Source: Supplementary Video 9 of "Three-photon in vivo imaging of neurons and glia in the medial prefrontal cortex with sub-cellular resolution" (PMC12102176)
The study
The authors build a three-photon microscope and use it through a cranial window to image neurons and glia in the medial prefrontal cortex (mPFC) of living mice.

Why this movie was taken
It is part of the microglia recordings in the mPFC. The mouse is Cx3cr1-CreERT2::Rosa26_tdTomato, in which tamoxifen makes microglia express the red protein tdTomato, excited at 1650 nm. It is shown in greyscale; bright signal is tdTomato. Left panel (d0) and right panel (d1) are sessions on two consecutive days, meant to show the same microglia. Each has its own printed clock: 0 to 25 min at left and 0 to 30 min at right in the first and last frames. Z-stacks were taken every 5-10 min for 30 min; the matching figure uses projections from about 850 µm deep, but depth and projection are not stated for this movie. Scale bars 10 µm.

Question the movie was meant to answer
How do the fine processes of microglia behave over each session, and how do the two days compare?

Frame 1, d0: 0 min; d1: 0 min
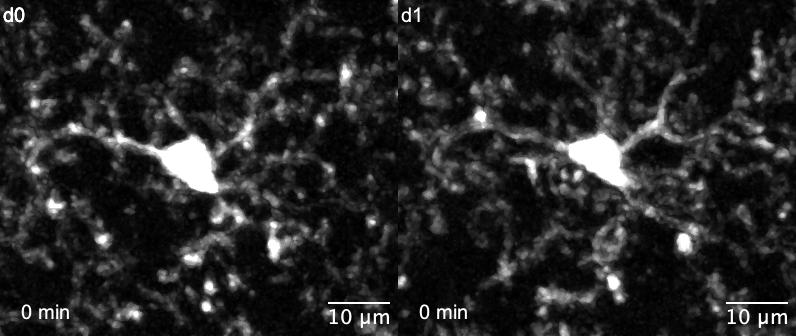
A microglial cell, the resident immune cell of the brain, sits in the prefrontal neuropil of a living mouse and sends branched arms among neurons, synapses and vessels that carry no label. Its tdTomato fills the cytoplasm, so brightness reports mainly how much cell volume lies at each point, not activity: the thick soma saturates, while submicrometre branches are faint. In other cortical imaging, unstimulated microglia keep the soma and main branches fairly still while actin-driven fine tips extend and retract within minutes, sampling their surroundings; ATP released by injury instead draws processes toward the source through P2Y12 receptors, which surveillance itself does not need (PMC5783715). The two sessions test how fast this remodelling runs here, and how much of the arbor survives a day.

At the start of both sessions the cell looks ramified and surveying, with a compact, angular soma about 12 µm long and 7 µm wide, slender primary processes and no swollen, amoeboid shape. The long arm that leaves the soma and curves away at its far end appears on both days, supporting the same cell identity, whereas the opposite arm forks differently on d1. Remodelling or a slightly different focal depth could explain that. The surrounding specks and short segments are probably fine branches crossing the imaged volume, some perhaps from neighbouring microglia. Motility cannot yet be judged.

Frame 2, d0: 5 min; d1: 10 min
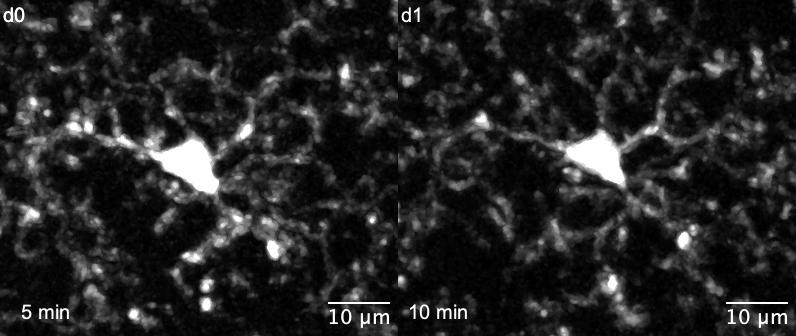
The microglial cell rebuilds its fine arbor while its scaffold holds still, the pattern expected of surveillance. On both days the soma and the main arms keep their places, but thin branches around them rearrange within 5-10 min. On d0 the cell fills out a spray of branches below its lower pole and gains an arching process above the soma. On d1 a short bright spur between the long arm and the soma vanishes completely. A loop about 5 by 7 µm below the soma opens rather than vanishes: its lower end goes, a bead on one wall stays, and the other wall remains as part of a thin forked branch running back beneath the soma from its lower pole.

Actin assembly and disassembly in the tips probably drive this turnover. The loop may have curled around a neurite or other unlabelled structure, but its target is unknown. The steady soma and compact bright bodies argue against gross drift, although small focal shifts could hide or reveal thin branches. The d1 signal also drops by about 13% overall, so its faintest losses are less certain than that of the spur. Gains and losses lie on several sides, with no convergence suggesting an injury response. The unequal intervals prevent a direct comparison of rates between days.

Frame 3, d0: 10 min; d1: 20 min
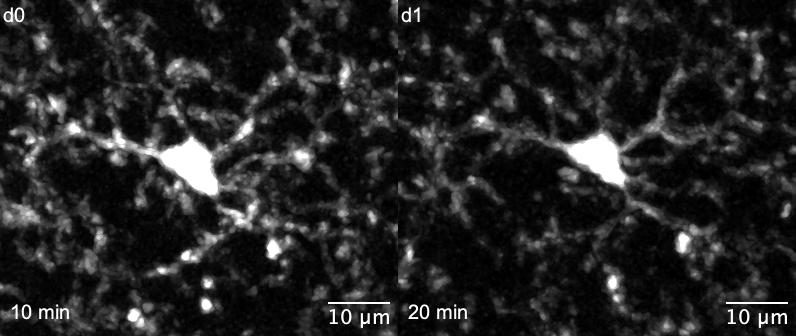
The microglial cell keeps remodelling its fine branches around a steady soma, and on d0 turnover reaches the outer parts of its main arms. There, two bright swellings beside the arm on the left of the soma give way to one, and a side branch near them becomes a shorter, thicker stub. The opposite arm appears to fork at its bend, while the spray below the lower pole resolves into a longer, slender branch. On d1, the backward fork beneath the soma weakens by about 40%, the last bead of the opened loop disappears, and a new process about 6 µm long appears beside the soma below the right-hand arm. The long arm's curved far end remains traceable. A branch from the lower pole, already reaching toward a compact bright body at 10 min, stands out more because fine branches around it fade, not because it lengthens.

The swellings may be cytoplasm gathered at branch points or bulbous tips. That body and others below the soma lie within about 1 µm of the same positions relative to the soma on both days, strengthening the cell match; they could be autofluorescent deposits. Gains and losses remain scattered, favouring surveillance over directed attraction, though focal shifts and a further overall dimming on d1 could contribute.

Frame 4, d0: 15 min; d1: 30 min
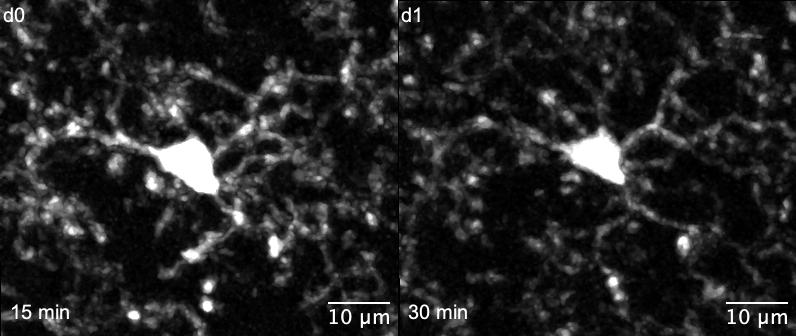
The microglial cell continues its patrol by swapping fine branches while keeping its soma and main arms. On d0, the patch above the soma brightens around the upright process and obscures its outline, so the process is hidden rather than clearly lost. A thin branch about 10 µm long now clearly links that area to the right-hand arm. This could be a new extension or a faint branch coming into focus. Farther down that side, a bright swelling on a side branch is lost and curved branches now outline an unlabelled gap. They might be skirting a neurite or small cell part, but their apparent contact could be overlap in projection. Between the long arm and the lower pole, a swelling 3-4 µm across appears, and a rod seen there at 5 min but not at 10 min lies again in the same place, so the cell may be revisiting one route or a lasting branch may be moving through the imaged depth.

On d1, a bright spot appears above the soma, the lower branch still runs toward the compact body, and the long arm's curved end persists. Replacement without a shared target still favours surveillance. The d0 changes span 5 min and the d1 changes 10 min, so they do not establish different rates.

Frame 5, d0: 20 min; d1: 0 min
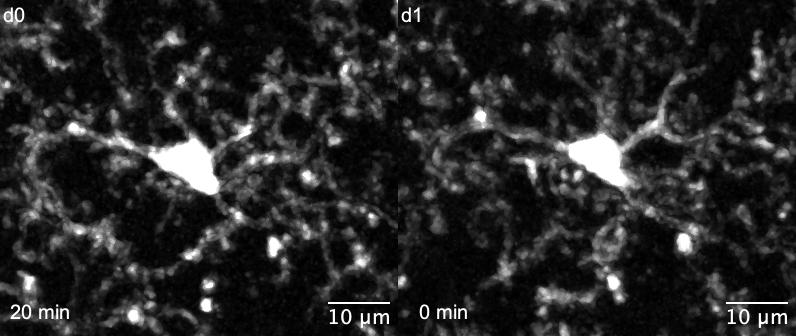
On d0 the microglial cell keeps exchanging fine branches around a stable soma. The thin branch that linked the area above the soma to the right-hand arm at 15 min is broken up by 20 min, so if it was a real extension rather than a focal change, it was short-lived. The patch above the soma clears, leaving the slender process that rises from the top of the soma distinct again, and a side branch on the left arm is largely lost. The swelling that appeared between the long arm and the lower pole at 15 min is also gone, so it was detectable for less than 10 min, and the rod beside it thins to a faint thread. Below the lower pole, the bright swelling dims as a thinner branch reaches farther out, perhaps because cytoplasm spread along it. Gains and losses again share no target, which fits surveillance.

The d1 recording has restarted at 0 min, so the returning loop and spur are not regrowth. Compared with its 30 min state, the cell kept its soma, forked right arm and nearby compact bodies over the session, while much of its fine arbor was rearranged: a stable scaffold with labile tips. The d1 signal also fell by about a quarter over that session, so some faint losses may be dimming or a depth change.

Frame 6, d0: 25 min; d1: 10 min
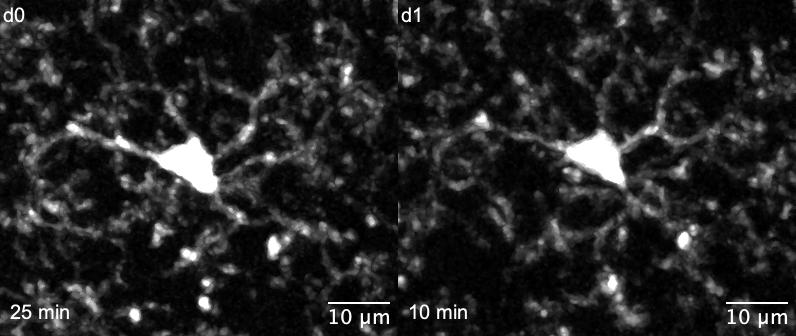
On d0, the microglial cell ends its session still turning over fine branches around an unmoved soma. Below its lower pole, the long beaded branch breaks up, leaving a stub near the soma and isolated bright pieces, as expected if it partly retracted or left the imaged depth; the brightest piece has kept its place all session. In the territory enclosed by the curved left arm, the dense branch cluster gives way to a thinner strand and scattered fragments. That arm persists, with the bright thickenings it has carried since the start, and two new bright patches appear between it and the lower branch. The process rising from the top of the soma also remains.

A thin branch again meets the right-hand arm from above the soma, close to the link seen at 15 min. Its earlier loss may therefore have been a focal change rather than retraction, although regrowth is possible.

The d1 panel replays its first 10 min and adds no independent turnover. Both days show a lasting scaffold with labile fine branches, without convergence on one site.

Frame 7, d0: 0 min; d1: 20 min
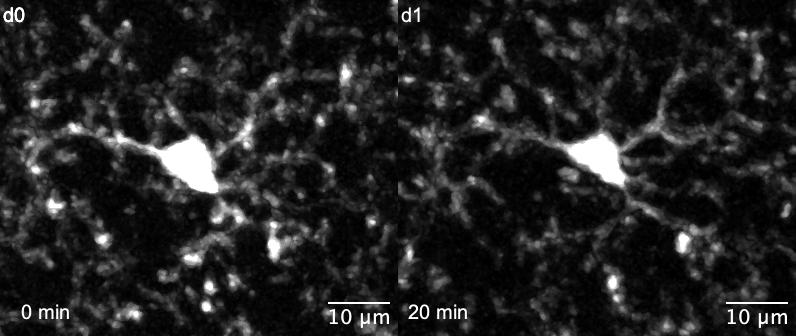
The microglial cell has not reset its arbor: the d0 recording has looped back to 0 min, so the apparent jump runs backward through the session. Read forward from 0 to 25 min, it shows the net result of surveillance. The soma, the long arm with its curved end and the opposite arm all persist, as do compact bodies below the cell, while the fine branches differ. A short fork with two bulbous tips below the lower pole becomes a single stub, and the thicker branch beyond it fragments. The territory enclosed by the long arm, sparse at the start, gains thin segments and loses a bright swelling.

A process rises from the top of the soma at both ends of the session and can be followed at most times between, with only the bright patch at 15 min blurring its outline. It therefore behaves like a lasting branch rather than a repeated probe, although its far end changes.

The d1 panel replays its 20 min state and adds no new turnover.

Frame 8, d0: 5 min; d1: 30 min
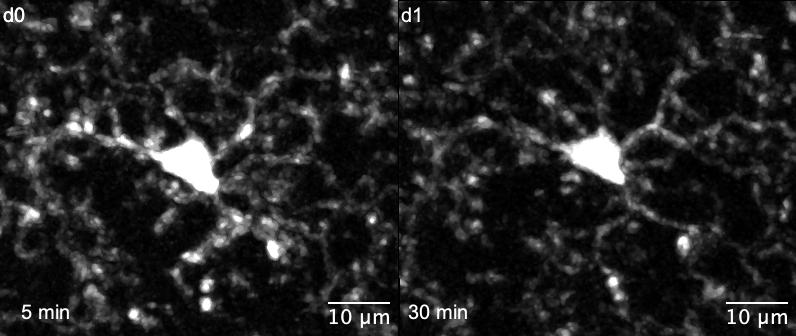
The microglial cell does nothing new here: both panels replay intervals already seen, 0 to 5 min on d0 and 20 to 30 min on d1. The d0 replay does show how quickly the cell reworks the territory enclosed by its long arm. Of the two bright swellings there at 0 min, the one nearer the soma dims to a weak patch, and the other is replaced by a bright patch about 4 µm farther out. The swelling may have moved, or two separate branches may have exchanged signal. The dimming nearer the soma was not final: signal was strong there again at 10 and 20 min before fading by 25 min, as if cytoplasm repeatedly gathers at one site or a branch moves through the imaged depth.

A rod about 5 µm long appears below the soma, and a small knob forms where the arm leaves it. If the rod is a new extension, it grew at about 1 µm/min, plausible for actin-driven motility; damage-directed processes in awake mouse cortex advance at about 1.6 µm/min (PMC6513965). It has no visible link to the soma, however, so a branch entering the imaged depth is equally possible. The soma and arm hold still, ruling out large sideways drift.

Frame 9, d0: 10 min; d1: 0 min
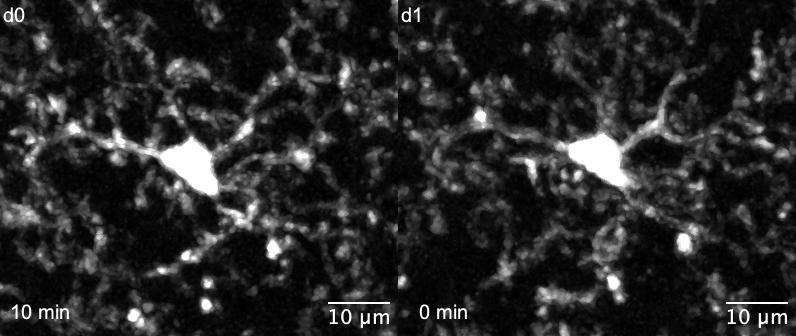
The microglial cell gives no new d1 data, because that panel has looped from 30 back to 0 min; the loop and spur reappearing below the soma are not regrowth. Read forward, the d1 session ends with fewer fine branches beneath the soma: the spur and most of the loop are gone and a cluster of small swellings dims to two, while the branch from the lower pole becomes a clearer strand. One wall of the loop survives as a thin branch. A bright swelling on the long arm dims by about 45% although the arm itself stays. The whole field loses about a quarter of its signal, so only part of that drop could be cytoplasm moving away.

The d0 replay, from 5 to 10 min, shows how intermittent some structures are. The rod below the soma, absent at 0 min, is gone at 10 min, yet it lay in the same place again at 15 min. The cell either probed one route twice or kept a branch that shifted in the imaged depth. On the right of the soma, a faint branch brightens into a strand about 14 µm long, meeting a bright swelling. Loss on one side and gain on another again fits surveillance.

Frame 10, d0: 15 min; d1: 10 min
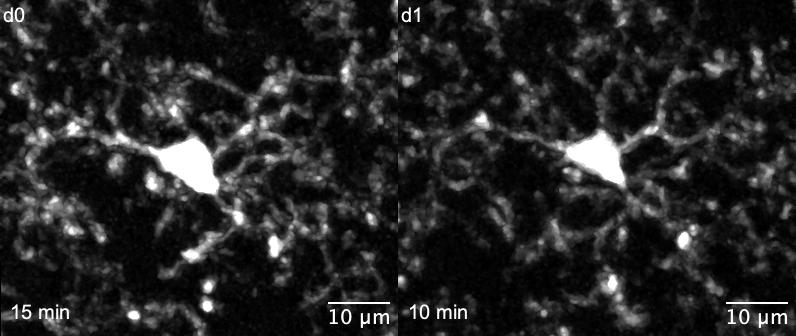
The microglial cell shows no new behaviour, since both panels replay intervals already described, but the d0 replay from 10 to 15 min revises one reading. The link between the patch above the soma and the right-hand arm was already faintly traced at 10 min, so its clear appearance at 15 min is better explained by an existing branch thickening or entering the imaged depth than by a 10 µm extension.

The strand on the right of the soma also keeps its course as the bright swelling at its end dims to a weak patch. Its cytoplasm may have moved along the branch, or the swelling may have left the imaged depth; the branch itself did not clearly retract. Between this strand and the right-hand arm, a curved branch becomes distinct, perhaps a new probe; it runs close to where the lower limb of the right-hand fork lies on d1. A swelling on that arm stays in place, so not all swellings are short-lived.

The d1 panel repeats the opening of the loop and the loss of the spur.

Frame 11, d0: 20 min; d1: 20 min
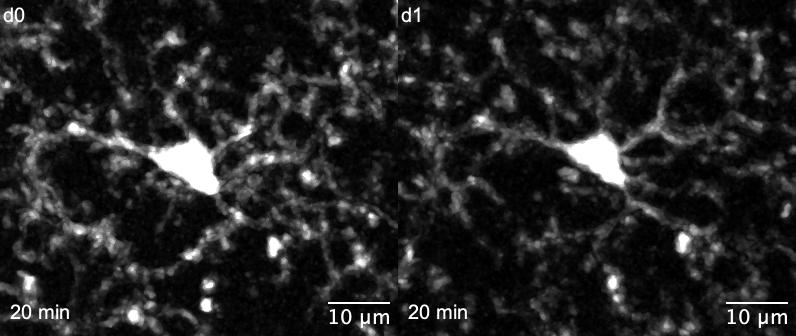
The microglial cell shows no new period of activity: d0 replays 15 to 20 min and d1 replays 10 to 20 min. The d0 replay does separate lasting branches from brief ones on the right of the soma. The curved branch that became distinct at 15 min between the right-hand arm and the strand below it is no longer traceable, so it was either a short-lived probe or a branch passing through the imaged depth. The strand itself remains and brightens: one bead keeps its place while a second appears about 3 µm nearer the soma. Cytoplasm has probably gathered there, since tdTomato reports local volume.

The right-hand arm also keeps its inner swelling and a distal side branch, although the bright cluster between them dims and the link above the soma disappears. Persistence beside loss within one small territory makes a uniform focal shift an incomplete explanation and supports selective turnover, with no shared target.

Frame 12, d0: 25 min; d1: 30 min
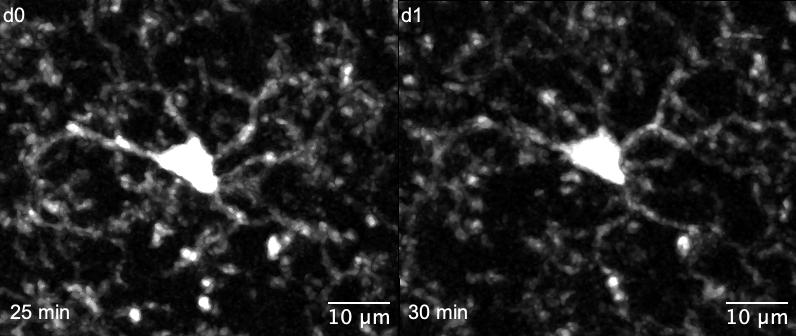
The microglial cell gives no new data here, as d0 replays 20 to 25 min and d1 replays 20 to 30 min, but the d0 replay refines how the surroundings of its long arm change. The bright swelling nearer the soma is a lasting part of the arm: it is present at every d0 time point and changes little in brightness, and the outer swelling also keeps its place. Below the inner one, a faint stalk now leads from the arm toward patches about 6 µm away, where a diffuse patch had lain close under the arm. The swelling may mark a branch point from which a side branch extends, though a branch entering the imaged depth would look similar.

Deeper in that territory, the dense cluster breaks into fragments and a thin strand, while a bright piece appears elsewhere. Across both sessions, soma and main arms last as fine branches turn over, consistent with surveillance. Compared at equal 10 min steps, gains plus losses make up about 65% of the brightest fine-branch area on d0 and 64% on d1, so no difference in turnover is evident. Noise and focal shifts inflate both values, and one cell cannot settle it.

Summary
A microglial cell surveys its surroundings with a stable soma and main arms that carry labile fine branches, probably driven by actin turnover in their tips. tdTomato reports local cell volume here, not activity. On d0 (0 to 25 min), the soma, both main arms and the swellings on them persist. The spray below the lower pole becomes a longer branch by 10 to 15 min, then fragments, leaving a stub at 25 min. A rod about 5 µm long below the soma appears at 5 min, is gone at 10 min and is back in the same place at 15 min; a swelling beside it is seen only at 15 min. On d1 (0 to 30 min), a spur vanishes and a loop below the soma opens by 10 min, one wall surviving as a thin branch, while the lower-pole branch, present throughout, stands out more clearly by 20 to 30 min. Signal outside the soma falls by about a quarter over d1, so some faint losses may be dimming or a depth change. Gains and losses share no target, and the soma stays compact, fitting surveillance rather than an injury response. Later frames replay these sessions.

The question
The movie answers for one cell. Within each session, fine processes rearrange between successive time points 5 to 10 min apart while the soma and main arms stay put (d0: 0, 10, 15, 25 min; d1: 0, 20, 30 min). Across days, the soma's shape, the long curved arm with its outer swelling and the compact bodies match, supporting the same cell, whereas the fine arbor differs and the right-hand arm forks nearer the soma on d1. At equal 10 min steps, gains plus losses make up about 65% of the brightest fine-branch area on d0 and 64% on d1, against about 89% for deliberately mismatched fields, so turnover looks alike on both days. These values are upper limits, because noise and focal shifts add apparent change, and they come from one field. Changes made between sessions cannot be timed.

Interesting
1. Compact bodies below the cell stay within about 1 µm of the same positions relative to the soma on both days while branches around them change, and so does the outer swelling on the long arm. The bodies could be autofluorescent deposits, which occur in microglial lysosomes even in young mouse cortex (PMC10624656), or stable contents of microglial processes. Their persistence is clear, their identity is not. Imaging label-free mice or a second emission band would test this.

2. The rod below the soma on d0 is present at 5 min, absent at 10 min and present again at 15 min with nearly the same length and direction. The cell may probe one route repeatedly. Confidence is low, because one branch shifting in depth could do the same. Faster, thicker stacks registered in three dimensions, with actin labelled, would separate these.

3. The right-hand arm is mainly a single bent process on d0 but a clear fork close to the soma on d1. A curved branch seen near the matching place on d0 at 15 min suggests that a transient branch could have become a lasting limb overnight. Confidence is low to moderate, since depth or tilt could differ. Full-volume reconstructions every few hours, aligned to labelled vessels, would test it.

